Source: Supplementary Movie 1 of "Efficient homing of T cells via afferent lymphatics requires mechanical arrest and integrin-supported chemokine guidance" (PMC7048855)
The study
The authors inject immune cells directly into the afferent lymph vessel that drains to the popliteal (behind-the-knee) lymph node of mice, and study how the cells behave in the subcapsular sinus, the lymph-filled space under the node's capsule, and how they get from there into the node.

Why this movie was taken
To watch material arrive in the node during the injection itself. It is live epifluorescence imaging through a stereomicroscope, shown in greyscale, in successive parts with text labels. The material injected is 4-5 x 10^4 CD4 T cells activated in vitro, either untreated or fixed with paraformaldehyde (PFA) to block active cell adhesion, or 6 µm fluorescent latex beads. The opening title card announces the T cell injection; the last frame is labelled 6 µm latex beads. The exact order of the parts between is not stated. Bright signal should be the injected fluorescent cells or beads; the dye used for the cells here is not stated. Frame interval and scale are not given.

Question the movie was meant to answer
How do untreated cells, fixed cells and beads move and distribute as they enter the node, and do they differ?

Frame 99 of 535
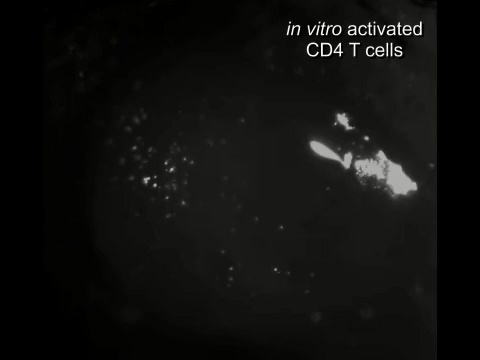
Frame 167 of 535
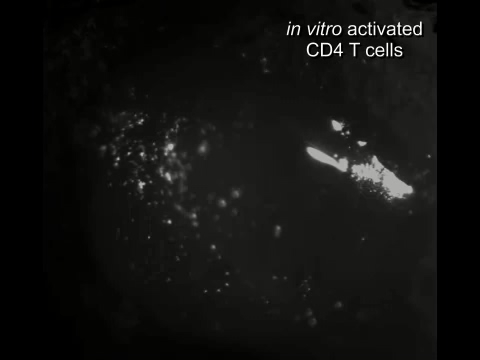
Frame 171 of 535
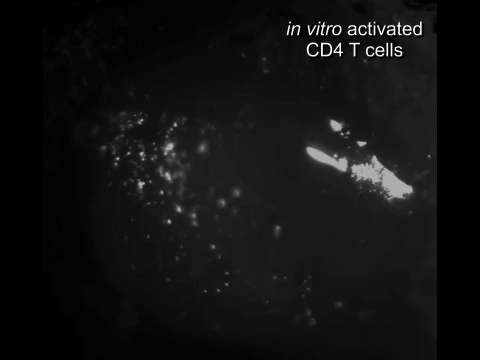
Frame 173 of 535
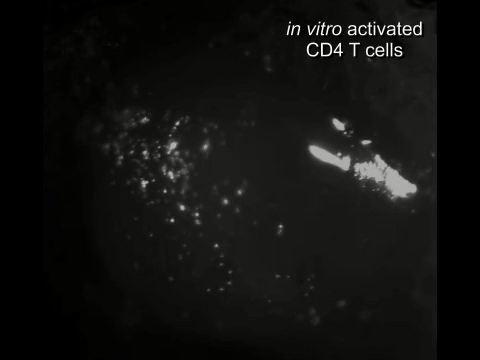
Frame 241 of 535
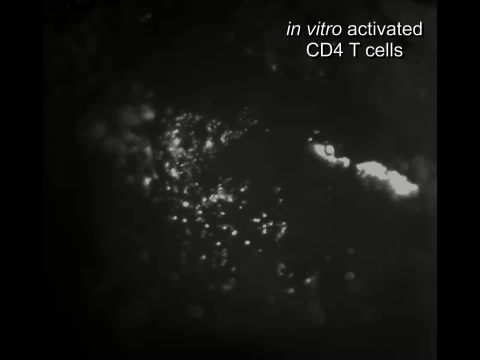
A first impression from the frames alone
Deposits build from the far side back toward entry. Seen: untreated cells collect first along the margin opposite entry (62-107), and later clusters form progressively further in, nearer entry (199-265). Fixed cells also lodge first on the side opposite their clumps (306-351), and the sector beside the persistent clump fills last (382-415). Simple capture along the path would load the near sinus first. Inference: flow near entry may be too fast to permit arrest, and retention may spread upstream as distal paths fill or flow weakens. Because fixed cells do it too, active adhesion is not needed. This would make arrival order and dose set a cell's position in the node. The late bead deposits at the far and lower margins do not clearly follow this rule.

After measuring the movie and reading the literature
Backward build-up toward the entry not shown
Injected cells tend to settle first away from the bright clumps in two filmed lymph nodes, but the clumps are not shown to be the way in, and in at least one node cells first appear at a different edge, so building backward toward entry is not demonstrated.

The first reader saw cells settle first opposite the bright clumps and later nearer them, and read this as retention spreading upstream toward the entry. The claim needs a known vessel mouth and the direction in which cells travel. The mouth is not resolved in either node. An unselected test of travel direction gave 38 of 58 steps toward the clump in the untreated node, against 33 of 56 and 33 of 58 in mismatched controls, and it missed the stream that is plain to the eye in the fixed node. That test decides nothing.

The order relative to the clumps is real but modest: rank correlations of about -0.3 for 326 spots in one untreated node and 400 in one fixed node, blurred by movement and refocusing.

What weakens the upstream reading is where cells come into view. In the fixed node, a glow at the right lower margin at frames 304-305 becomes a stream spreading left. Across 16 columns the order is weak (rho -0.50, p=0.049), and strong once one late column is set aside (rho -0.84). The clump at the top is not its source in view. In the untreated node, first signal is at the lower-left rim, and 14 rim rows fill upward. Five transits picked by eye all head inward from the lower left, three of them toward the clump. The gap before the clump tip has transients in 4 of 226 frames, against 37 at the rim and 12 in an empty control. In these few events, deposits near the clump lie at the end of travel, not upstream.

Several results also count against a simple alternative. Arrival time is unrelated to distance from the visible inflow, so orderly near-first filling is not shown. Some untreated cells pass the rim and stop further on. One fixed-node sector fills late although it lies near the first stream's margin. A hidden route from the clump remains possible.

The most likely account is therefore modest: cells enter the visible face at margins other than the clump and lodge sector by sector along channels. Why a sector fills when it does is untested. The bead part starts loaded, and the two other movies opened do not show injection.

The paper already reports passive, instantaneous arrest and equal spread of fixed and untreated cells, with end-point figures only. A flow model puts fastest sinus flow at inlet and outlet but argues that cells adhere mainly near the inlet. The backward rule should be dropped as unsupported; sector filling is a weak lead from two nodes.

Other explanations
1) First reader's upstream spread toward entry: about 0.12. For: rho about -0.3 to the clump in 2 of 2 nodes; late sector beside the fixed clump; late sector near the fixed inflow margin. Against: fixed stream starts at another edge; eye-selected untreated transits run toward the clump; no relation to visible inflow. Not excluded, because the clump in the untreated node may be an afferent vessel feeding by a hidden route.
2) Several mouths or channels opening in turn: about 0.25. For: fixed upper-right sector fills at about 360-392, with a diffuse glow on the right margin at 379-388. Against: no second vessel is resolved.
3) Refocus, drift and curvature making the order by themselves: about 0.08; a likely contributor anyway (focus change near 165-168; shifts). Against: abrupt arrests and the fixed stream are real motion.
4) High flow near the mouth preventing arrest (a cause that could act within any of the above; not tested): models put highest sinus velocity near inlet and outlet, yet one argues most cells adhere near the inlet.

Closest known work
PMC7048855 (opened, source): same movie; passive arrest and equal spread of fixed and untreated cells; no time order.
PMC9626437 (opened, passages): nearest other paper. Spherical node model with mouse popliteal parameters; highest sinus velocity and shear near inlet and outlet, lowest at the equator; argues most cells adhere near the inlet. No cell imaging.
PMC8231499 (opened, passages): same laboratory and injection method with neutrophils; end-point positions; no arrival order in passages read.
PMC9251010 (opened, passages): size-dependent tracer accumulation after subcutaneous injection; end-point.
PMC11554713 (not opened; abstract seen in search): node flow model.
Left as new: only an untested, two-node hint that sectors fill in succession.

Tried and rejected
Running-median arrival maps: jitter breaks persistence.
Streak shape detection: axis without direction.
Sampled-frame new-spot medians: noisy; replaced by tracks.
Unselected linking of transients with mismatched-frame controls: no excess over controls and failed to find the visible fixed stream; neither supports nor refutes a direction. A check was a failed script.
Bead part: already loaded at first frame, with saturation.
Guessed PMC id for the Birmingham sinus-on-a-chip paper was wrong and search did not find it; known only through citation in PMC9626437.

